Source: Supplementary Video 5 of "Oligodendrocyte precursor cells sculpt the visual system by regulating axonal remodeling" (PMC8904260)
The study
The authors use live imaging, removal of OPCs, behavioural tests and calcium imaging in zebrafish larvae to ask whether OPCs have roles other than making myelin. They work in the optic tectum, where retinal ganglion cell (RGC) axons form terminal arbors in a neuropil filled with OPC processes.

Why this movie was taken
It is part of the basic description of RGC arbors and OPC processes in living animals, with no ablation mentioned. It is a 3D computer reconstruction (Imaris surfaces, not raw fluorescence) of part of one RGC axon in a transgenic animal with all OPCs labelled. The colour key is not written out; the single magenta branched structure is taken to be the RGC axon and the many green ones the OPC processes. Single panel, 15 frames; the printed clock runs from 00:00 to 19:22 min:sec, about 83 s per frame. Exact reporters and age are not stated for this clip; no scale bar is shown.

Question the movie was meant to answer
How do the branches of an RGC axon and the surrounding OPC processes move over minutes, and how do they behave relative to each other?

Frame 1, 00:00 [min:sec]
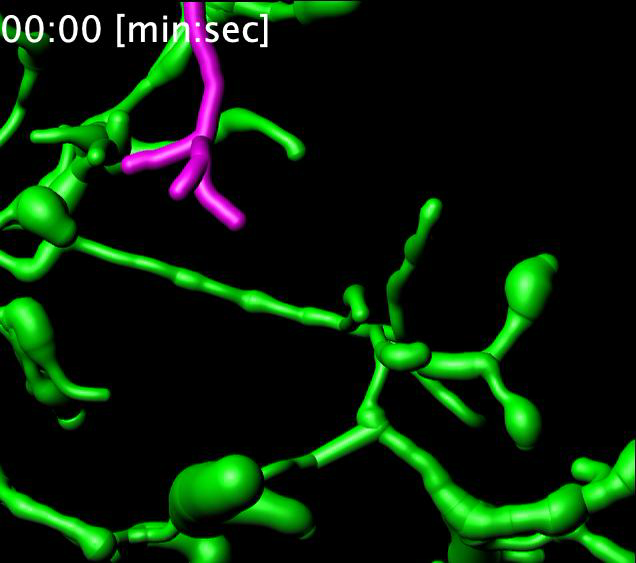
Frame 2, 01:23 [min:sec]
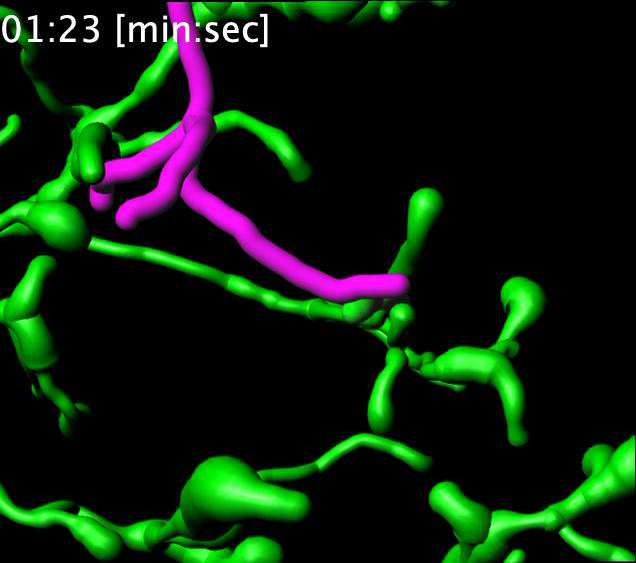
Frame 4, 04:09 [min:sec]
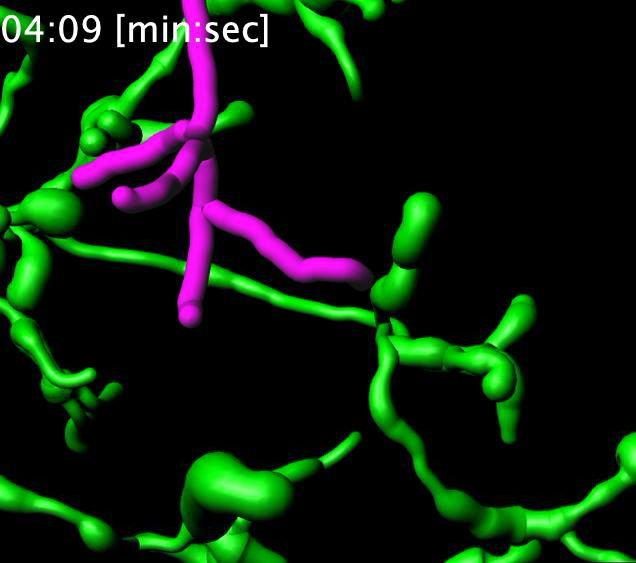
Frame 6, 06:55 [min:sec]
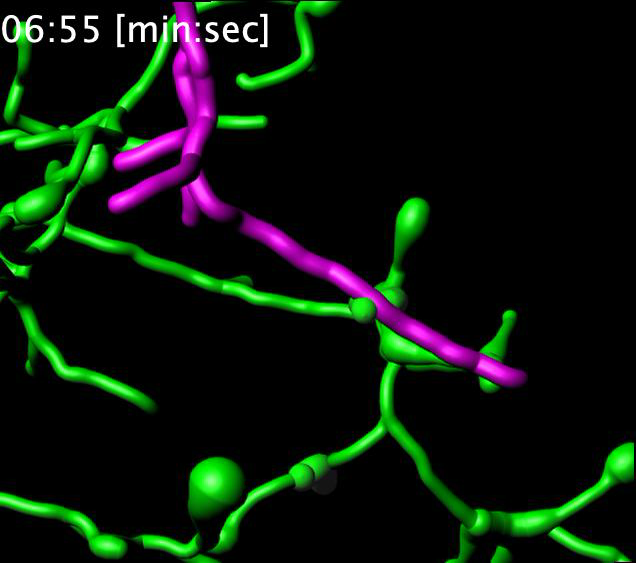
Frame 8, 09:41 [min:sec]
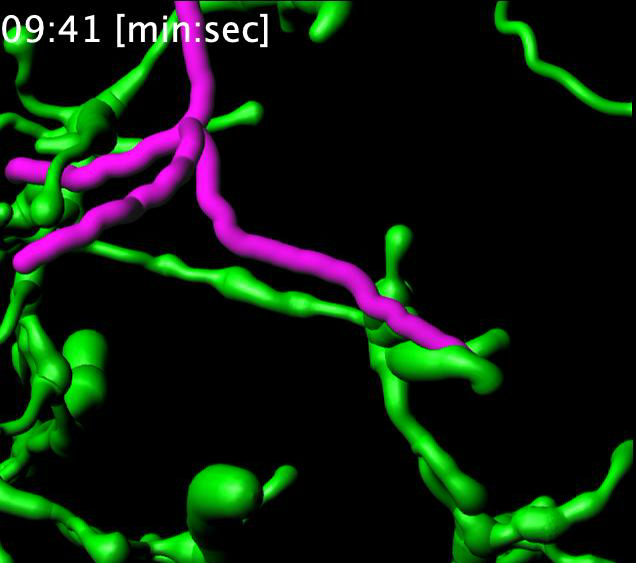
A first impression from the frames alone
OPC process beside the node tends to shorten when RGC branches reach out and lengthen when they withdraw. Seen: the OPC process is long at 00:00 and 01:23, shortens from 02:46 after the RGC long twig shoots out, and stays fairly short while that twig is extended (04:09 to 09:41). It lengthens at 12:27 to 15:13 as the twig withdraws and is lost, shortens again at 16:36 and 17:59 when a new long RGC branch occupies the sector, and re-extends at 19:22 as that branch shortens. The notes described each change alone and concluded there was no consistent coupling, but over the whole movie the two lengths look roughly opposed. Exceptions are 01:23, where both are long, which could be a lag of one frame, 11:04, where both are fairly short, and 19:22, where the RGC branch is still moderate. Inference: mutual avoidance, turn-taking for the same space, or activity-dependent OPC retraction. One post hoc pair with slow drift can correlate by chance.

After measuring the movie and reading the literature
Apparent glia-axon turn-taking does not hold up
In one 19-minute clip a tiny glial process beside a fish optic axon was often short when axon twigs reached out, but in the raw recording that continues from the same site it stayed short after the twigs had withdrawn, so the pairing is most likely coincidence.

Three tests the claim needs cannot be run from these files: 3D lengths from raw stacks, other animals, and removal of a twig. Everything below is one OPC process beside one axon in one animal.

OPC processes and retinal axon twigs in the tectum both extend and retract over minutes. The first reader thought this pair traded space. The sequence of lengths is largely as described: the OPC process is long at first, short from 04:09 to 11:04, long at 12:27-15:13, short at 16:36-17:59 and long at the end. Levels oppose axon reach, r = -0.62. An automatic occupancy measure agrees, at -0.54 to -0.67, and only 1.4-6.8% of windows elsewhere are as extreme. That counts for the reader, although the pair was picked afterwards from about a dozen processes. With autocorrelation kept, p is 0.05-0.16, and changes are opposed in only 5-8 of 14 steps.

The main movie is a tracing, so I registered it to Supplementary Video 4, the raw recording of the same minutes. The early shortening is real fluorescence. The later lengthening is partly doubtful: in three frames (11, 12, 15) the traced tip meets faint processes descending from above and the raw tip cannot be separated.

Video 4 also continues. Between frames 16 and 31 the right-hand twigs withdraw. Turn-taking predicts re-extension. The raw OPC tip reaches its opening length in 0 of 7 usable frames at one threshold and 0 of 9 at another; it is slightly longer than when the twig was out, but not significantly (p 0.47 and 0.19). Raw tip against raw tip gives r = -0.03 and -0.05 for these frames, and 6 of 10 usable steps are opposed. The raw measures are crude: the axon tip works only at the lowest threshold, and merged frames were left out.

Contact is also doubtful. Seen from the side at 08:18, the OPC tip lies some 3 µm behind the shaft by rough scaling, and the twig does not touch it. That is one time point, after the process had shortened, so earlier contact is not excluded. Activity was not imaged.

The paper reports the converse, axon tips retracting after OPC contact in 83 of 263 events, and Fig. 2a shows this clip without remarking on the OPC process. OPC withdrawal on touching other glia is known, as is ordinary process motility in the lineage.

Seen: the length changes, and a marginal opposition of levels within 19 minutes. Inferred: coincidence between two motile structures, about 75%, sharpened by tracing. Left open: one OPC withdrawal just after one twig burst at 01:23-02:46.

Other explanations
1. Genuine local coupling (repulsion, turn-taking, activity-dependent retraction), about 12%. For: level anticorrelation at the edge of two nulls and one well-timed event (1 of 1 at frames 2-3). Against: steps, raw continuation 0 of 7 and 0 of 9, and depth. In Video 6 at 08:18, about 90 degrees round (frame 21), the OPC tip is roughly 100 display px from the shaft in depth, some 3 µm by my rough scaling; the twig does not touch it (one time point, read by eye). This does not exclude contact at 01:23, when the process was longer. No activity was imaged.

2. Tracing identity makes the whole effect, about 10%. For: 3 frames (11, 12, 15) where the traced distal part meets descending processes. Against: the frames 1-9 shortening is plain in raw, and truncating hooks barely changes r.

3. Drift, focus or bleaching, about 3%. Against: drift up to about 1 raw pixel over frames 1-15; mean green 86 to 80. Tilting in z could still change projected length.

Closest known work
PMC8904260 (source; passages and figures read), the nearest: same cells and clip, RGC retraction with and without OPC contact. Different: direction, and OPC length is not measured. Nothing established is left as new; only an untested single event.

PMC4181976 (opened, passages read): zebrafish OPC processes retract after touching motor exit point glia. Same: OPC process withdrawal on contact. Different: glial partner, spinal cord.

PMC11150666 (opened, passages read): zebrafish pre-myelinating oligodendrocyte processes extend, retract and stall; blocking vesicle release alters interactions with some axons but not overall motility. Different: spinal cord, later stage, no reciprocal lengths.

PMC9889886, PMC9534756 (abstracts only, not opened): OPCs ingest axons or presynapses. PMC8806189 (abstract only): Müller glia lateral process motility is unaffected by neurotransmission-evoked calcium transients.

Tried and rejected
- Raw magenta sector ROI: failed its control (r = 0.19 with traced reach), so its positive correlations with OPC ROIs over frames 16-30 (+0.42 to +0.81) are not used; the tip measure over frames 16-31 gives about zero.
- Proximal green ROI: weak control (0.39); distal ROI passed (0.83).
- Raw tips: green at threshold 35 passed (0.91, partly through limit readings at frames 11, 12, 15); at 50 only 0.43, so those values are supporting only. Magenta passed only at the lowest threshold (0.73) and is capped at 45.5 px.
- Limit readings at frames 17, 24 and 25 (threshold 35) were excluded as merged with neighbours, not scored as short; if frames 24-25 were real extension they would count against my reading, but threshold 50 gives 14.5-15 there and the images show no arch.
- Lag: strongest at 0 (-0.62; +1 frame -0.49 for reach); too few points to claim a delay.
- Video 4 after about frame 32: neighbours enter the sector and the process cannot be followed.

